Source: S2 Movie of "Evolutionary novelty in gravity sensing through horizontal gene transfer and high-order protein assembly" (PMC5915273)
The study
The authors study the octahedral protein crystals found in vacuoles of the sporangiophore (the giant single-celled fruiting stalk) of the fungus Phycomyces blakesleeanus, which act in gravity sensing. They ask what the crystals are made of, how they are held together and where their protein came from in evolution.

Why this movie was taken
It is one of a pair testing crystal stability under chemical treatment; the companion movie uses the reducing agent DTT. Here, crystals purified from sporangiophores (presumably wild-type NRRL155) are suspended in Tris-buffered saline on a slide, and SDS, a protein denaturant, is added at one side of the coverslip to a final 0.1%. There are no living cells and no fluorescent marker is mentioned; the single panel is a greyscale transmitted-light-type view taken on an Olympus BX51. The printed clock runs from 0.0 to 16.8 s over 57 frames (about 0.3 s apart if evenly spaced). When SDS reaches the field is not stated. Scale bar 5 µm; reported average crystal edge is about 5 µm.

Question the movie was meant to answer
Does SDS affect the purified crystals, and if so, how and how fast do their shape, size and appearance change?

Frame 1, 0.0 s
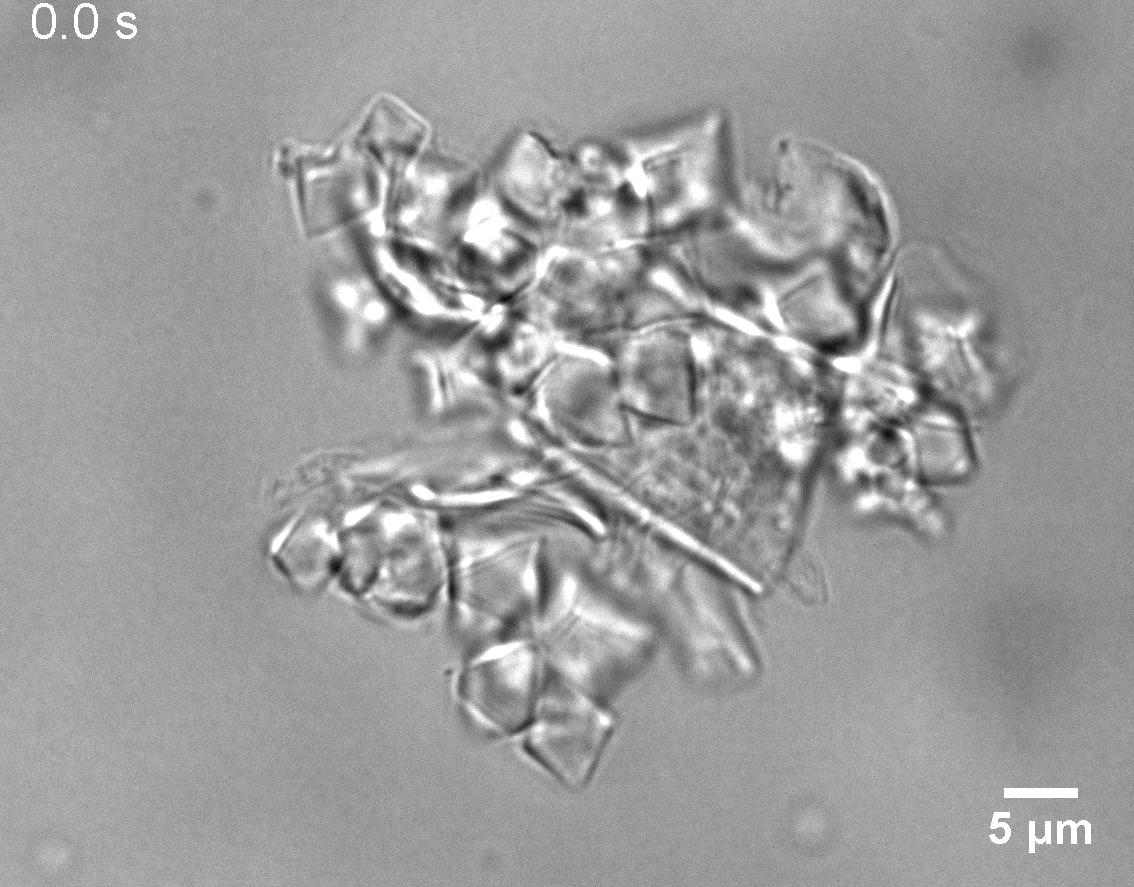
The crystals still look intact: flat faces and sharp corners show that their protein is packed in an ordered lattice, with no sign yet that SDS has disrupted it. Faceted bodies of roughly 5 µm lie around the margins of the clump, with diamond, square and polygonal outlines expected of octahedra seen at different angles. Their contrast comes from dense protein bending light more than the surrounding buffer does. The crystals cling to curved sheets, straight strips and a granular patch, probably residual wall, membrane or other sporangiophore material carried through purification. This debris provides a useful comparison, since wall polysaccharide should resist SDS better than protein.

In the living sporangiophore, such crystals sit in the vacuole; earlier work showed that they are denser than the sap and sediment when the stalk is tilted, helping it sense gravity and bend upward. That role needs a compact, durable particle.

Here the crystals have no cell around them, so any change should reflect their own chemistry. SDS coats proteins, disrupts hydrophobic and other noncovalent contacts, and unfolds them. If those contacts hold the lattice together, the crystals should soften, swell or dissolve; if covalent crosslinks also bind it, some framework could persist. Whether SDS has reached this clump cannot be told from one frame.

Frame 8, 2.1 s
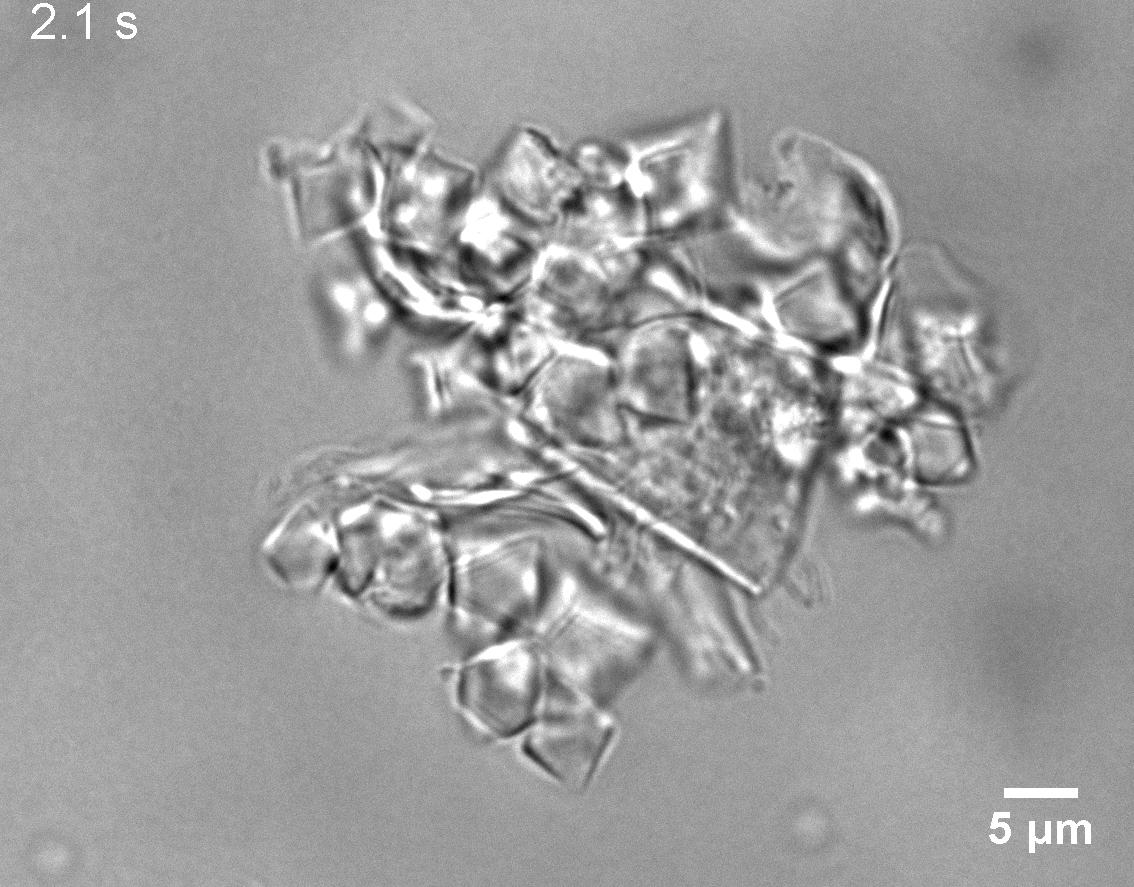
The crystals on the outer left of the clump are beginning to change, probably because SDS has reached them and is loosening the noncovalent contacts between their protein molecules. None has dissolved. The topmost crystal at the upper left loses its crisp outline, mostly in the last half second, and the crystal at the far left of the lower group grows slightly broader and softer-edged. The lowest crystal also loses some edge contrast. Protein that unfolds and takes up water would bend light less and occupy more space, so early swelling would fit.

Most other crystals keep their facets, and the long straight strip stays put, so the whole clump has not simply gone out of focus. Exposed crystals would be expected to meet detergent first. However, some wisps of debris and the upper-left group also shift a little, so fluid flow tilting or lifting individual crystals could explain part of this. Swelling that continues in fixed crystals would settle it.

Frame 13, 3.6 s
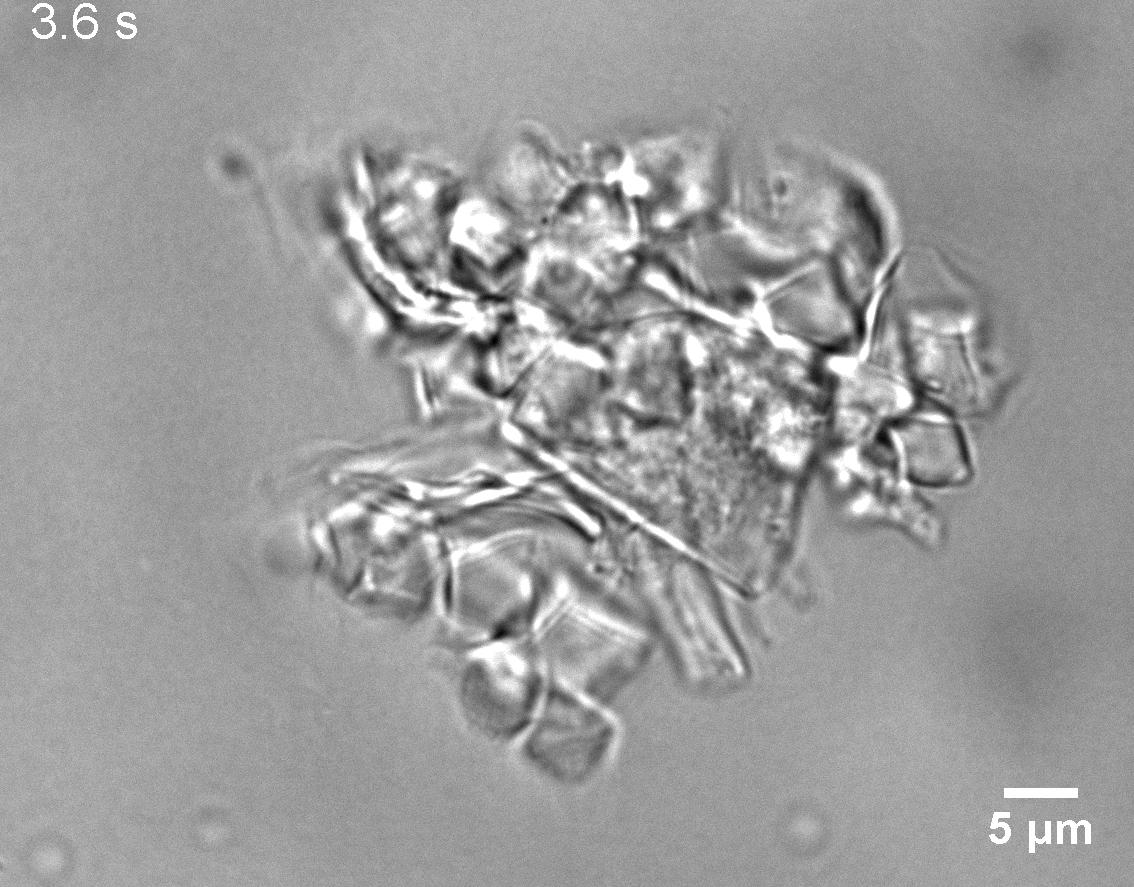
SDS is now taking the lattice apart, and the crystals that react first swell as they fade, one after another from the outer left inward. The square crystal at the upper left loses its contrast within about a second, yet its outer face stays straight and advances about 2 µm into the buffer as a faint line, taking a particle at its corner nearly 3 µm outward. The far-left crystal of the lower group does the same: a faint straight edge moves out ahead of its fading body. The large crystal at the top and the two lowest ones follow, mainly after 3 s: the top one loses its facets, while the lowest two round their corners and lose contrast but have hardly widened yet. Crystals on the right remain sharp, as does the straight strip.

This sequence suggests a detergent front spreading from the left. Faces that advance into the buffer while the central strip hardly moves make tilting by flow an inadequate explanation. Noncovalent contacts are probably essential to compact packing: once SDS breaks them, the protein unfolds, takes up water and bends light less. A face can move outward in one piece only if something still ties the protein together, so the crystals are not simply dissolving. The surviving strip and sheets fit SDS-resistant wall material.

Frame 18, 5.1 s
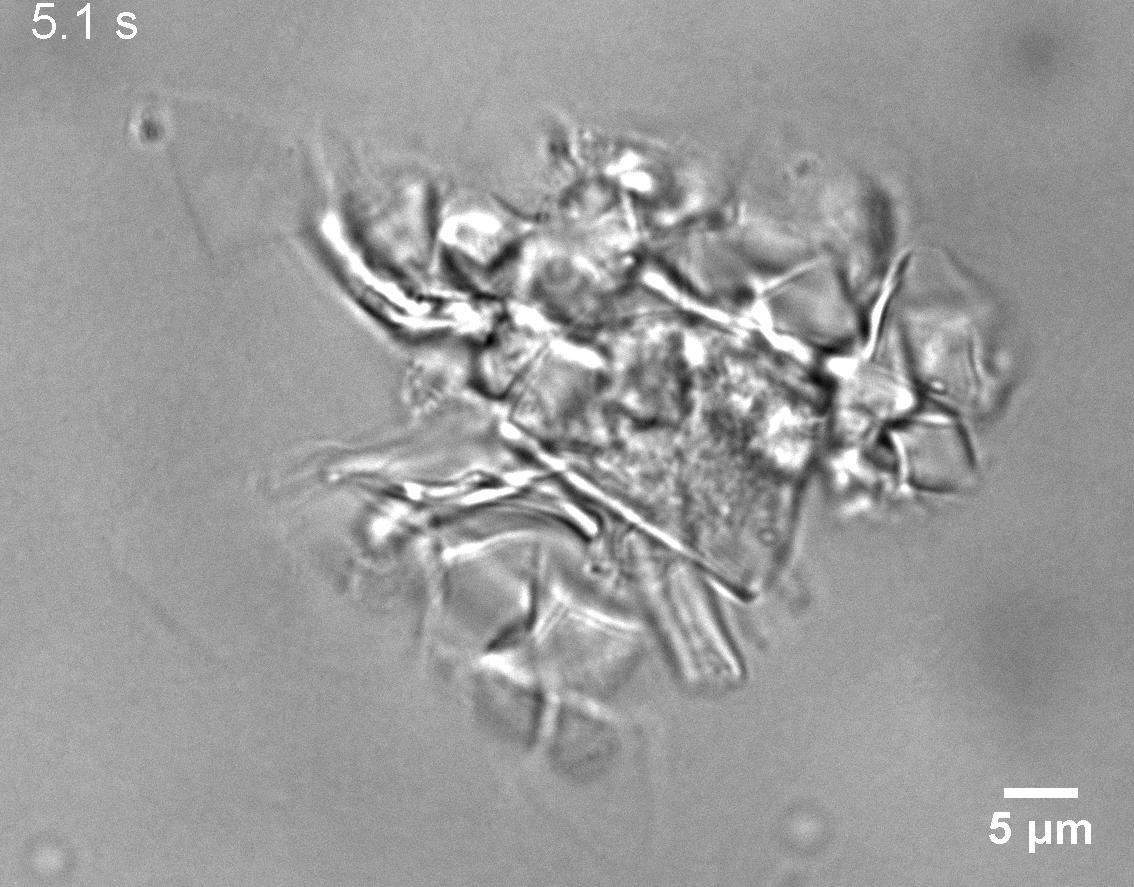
SDS is swelling the crystals into dilute, nearly invisible gels. The upper-left crystal now shows a faint outline with straight sides about 9-10 µm long, against about 5 µm at the start, and the particle at its corner has moved outward by another 6-7 µm. The far-left crystal of the lower group expands in the same way: a sharp-cornered, straight-edged outline advances about 7-8 µm into the buffer while the body behind it fades. Two separate crystals growing with their faces preserved make a drifting film unlikely.

The lowest crystal suggests how the change spreads. A pale, straight-edged rim moves outward by 2-3 µm, while the dark body inside it narrows from about 6 to 4.5 µm, so swelling probably starts at the surface and works inward as detergent penetrates, although a solid seen in projection is hard to read.

Bound SDS probably unfolds the protein and adds negative charge, so repulsion and osmosis draw in water, while surviving links, perhaps disulfides, keep the network from falling apart.

The reaction also spreads across the clump: the upper-right crystals soften, the lower right crystal keeps its corners, and the strip and sheets persist.

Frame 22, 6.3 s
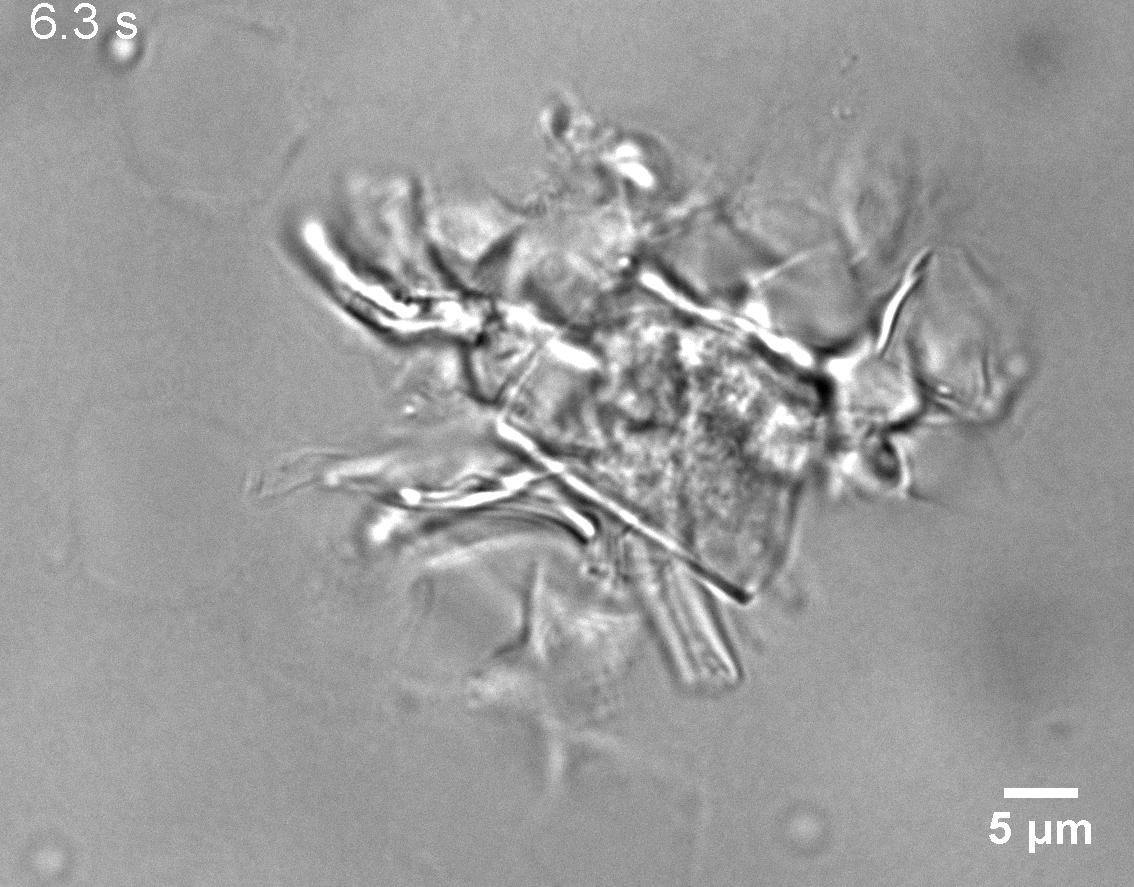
The crystals are turning into large, watery gels that stay bounded, and one of them now comes loose as a single piece. The upper-left ghost reaches about 12 µm across by 5.4-5.7 s, more than twice the typical crystal edge, and then hardly grows while its straight sides round off. From about 5.7 s its whole outline, with the particle still on the rim, shifts away from the clump by 3-4 µm or more. The particle's latest movement is therefore mostly drift of a free gel, not further swelling. A body this dilute that can be carried without tearing must still be held together by some links. Those could be disulfides, but this movie cannot identify them.

The far-left crystal of the lower group has become a second closed, rounded ghost of about 12-13 µm, so swelling to a similar final size is not peculiar to one crystal.

SDS has now disrupted the right side too: the lower right crystal keeps its corners until about 5.4 s, then loses its outline by 6.0 s as faint edge lines move outward from it. The lowest two crystals lose their remaining dark bodies, and the straight rim of the lowest one spreads outward by another 3 µm. The strip and curved sheets persist, although a thin strip on the right shifts outward, perhaps pushed by swelling neighbours or carried by flow.

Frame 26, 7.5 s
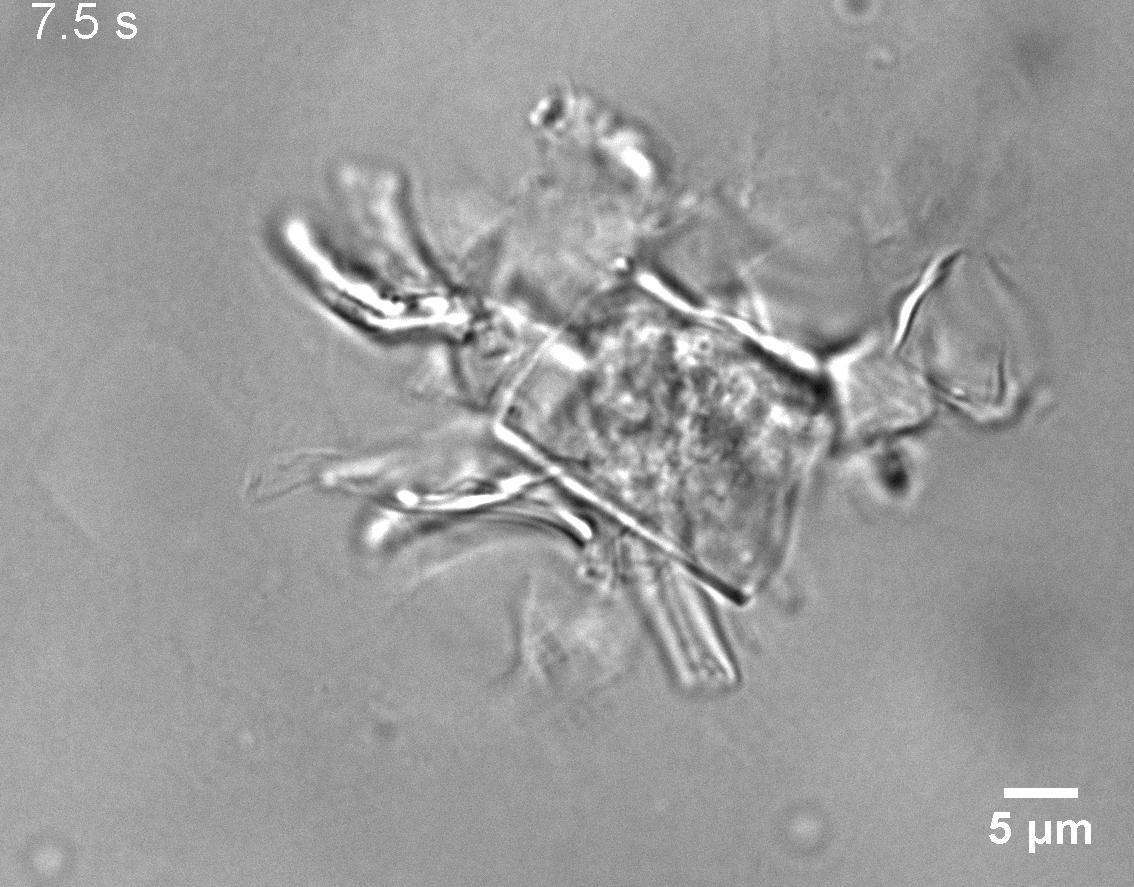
Most crystals are now watery gels, and the gels behave as cohesive bodies that flow can carry. The upper-left ghost does not dissolve in place: its outline keeps its rounded edge as it drifts off at roughly 10 µm per second and leaves the field by about 7.5 s, so its final size cannot be read. The ghost beside the lower group drifts the same way by about 4 µm, yet stays bounded and close to 13 µm across. Its swelling has therefore slowed greatly since it first spread into the buffer, as expected once the remaining links balance the osmotic pull of water.

The lines spreading below the lowest crystals vanish, and the upper-right remnants fade further. Dilution of the protein as water enters would bring its refractive index close to that of the buffer; a network finally dispersing would look the same, so lost contrast does not prove dissolution.

Debris moves apart in several directions, but only slightly: the curved sheet at the upper left shifts outward by nearly 1 µm, the cap of debris by less than 0.5 µm, and the right-hand strip by about 1 µm. This divergence fits swelling between the pieces, while the common drift of the two ghosts shows that flow acts as well. The long straight strip and granular patch persist, consistent with SDS-resistant, noncrystalline material.

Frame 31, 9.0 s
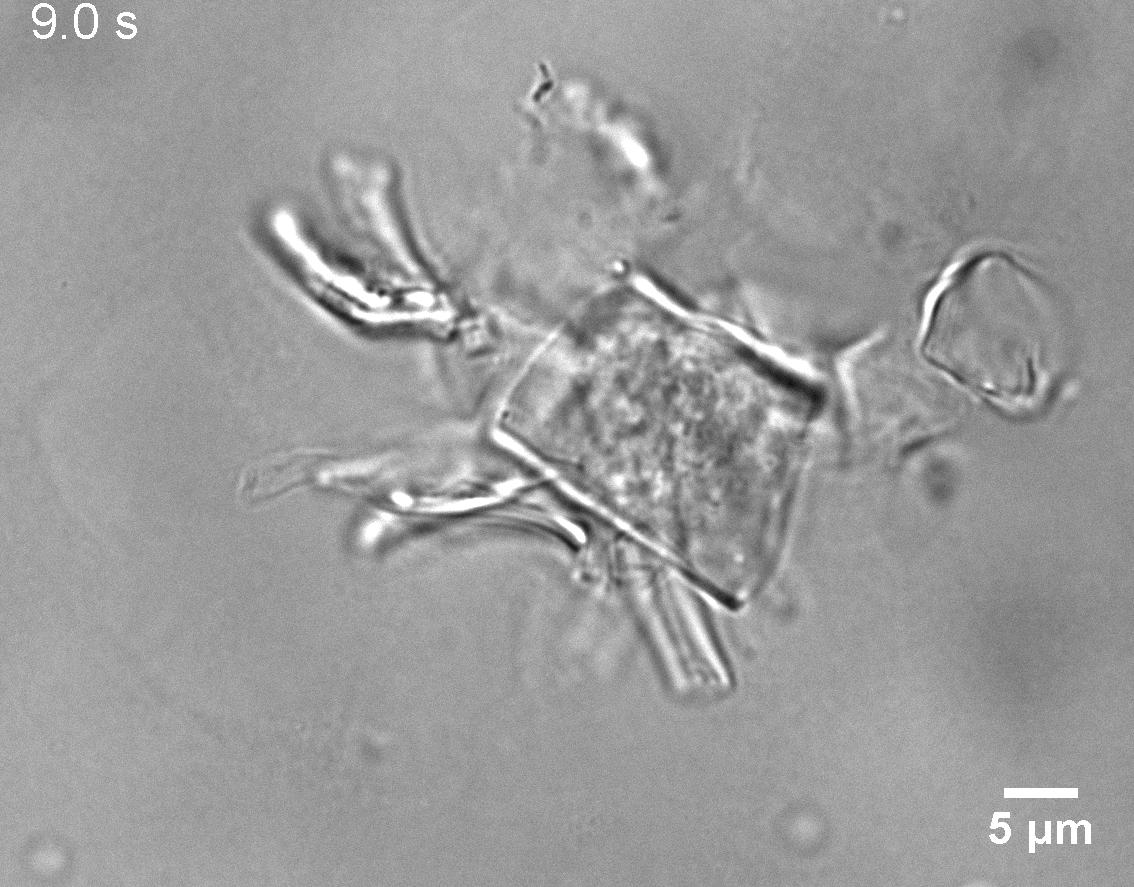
Late-reacting protein in the clump is still giving way. The angular body between the upper strip and the right-hand loop of debris, probably a crystal, keeps its edges until about 8.1 s, then fades and spreads by 8.7 s. Meanwhile the loop moves outward by roughly 2 µm, and a dark particle beside this body moves about 3 µm, mostly after 8.1 s, while losing contrast. A small square body of about 2 µm beside the upper-left sheets is still sharp.

The upper-left sheets move outward by nearly 1 µm, while the upper cap, the strips and the granular patch at the centre shift by half a micrometre or less. The larger movements lie next to the late-reacting body, which suggests pressure from its hydrating gel, although local flow could add to it.

The ghost beside the lower group remains bounded and again shows two straight edges meeting at a corner. So a gel that has already lost nearly all its refraction still keeps something of its crystal's shape; turning or a change of focus could explain why it looked rounder before. The bright bar beside the patch and the remnants of the lower group also fade, consistent with further dilution.

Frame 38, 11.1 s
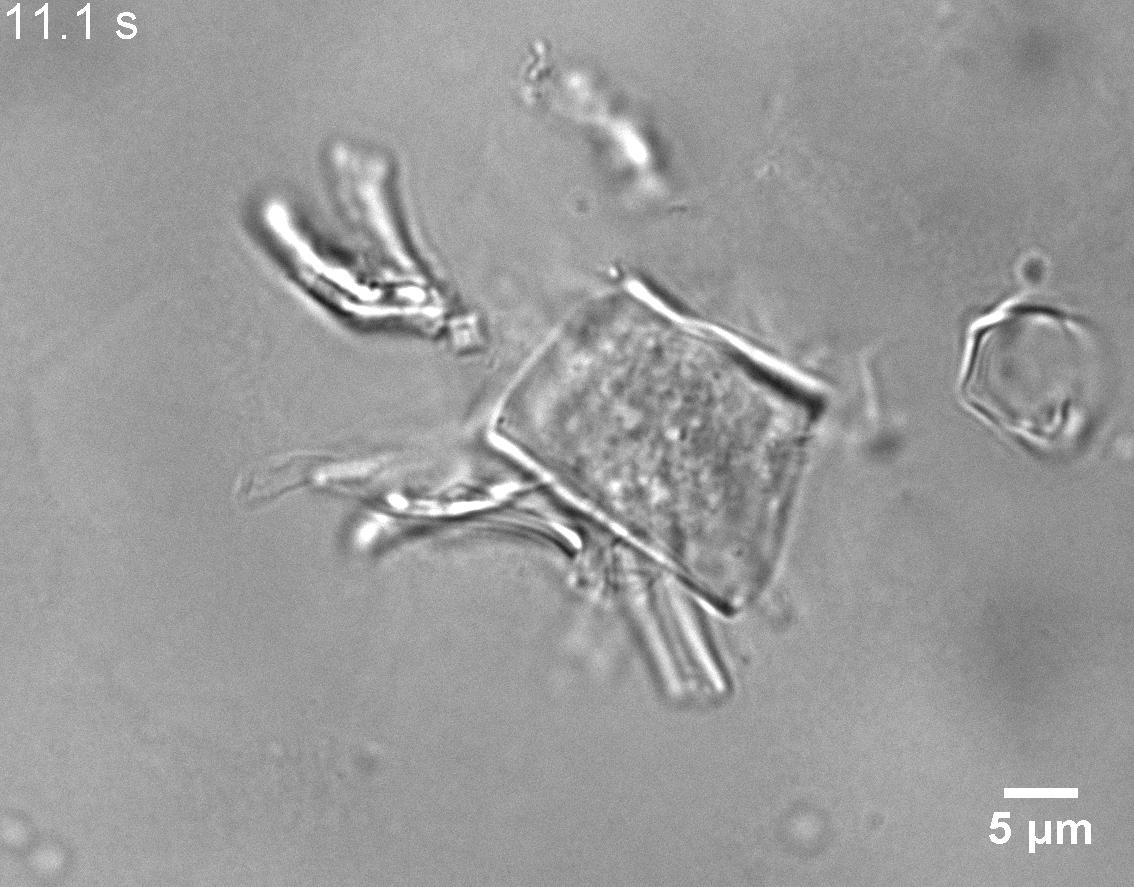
The swelling phase is nearly over, and the gel whose outline can still be followed has stopped growing visibly. The ghost beside the lower group keeps two straight, faint edges meeting at a corner; its longer edge measures about 11-12 µm at both 9.0 and 11.1 s. A free protein solution would have lost that edge, so links that survive SDS probably still hold this network at a stable, highly hydrated size.

The late-reacting body beside the upper strip loses its remaining angular lines, leaving one faint streak that drifts outward by 1-2 µm. The haze above the strip and the wisps joining the upper-left sheets to the central piece also fade. Here further hydration and dispersal of the network cannot be told apart.

The right-hand loop moves about 4 µm, outward but also sideways along the clump. The dark particle beside the fading body dims out by about 9.6 s, while a separate dark fragment of that body's edge turns back inward by nearly 3 µm. Swelling pressure alone should not draw a fragment back, so local flow, or a weakening gel releasing its debris, probably contributes.

The granular central piece, strips and sheets keep their form, as resistant wall material might. A square body of about 2 µm beside the upper-left sheets also stays sharp; it could be debris or a small unreacted crystal.

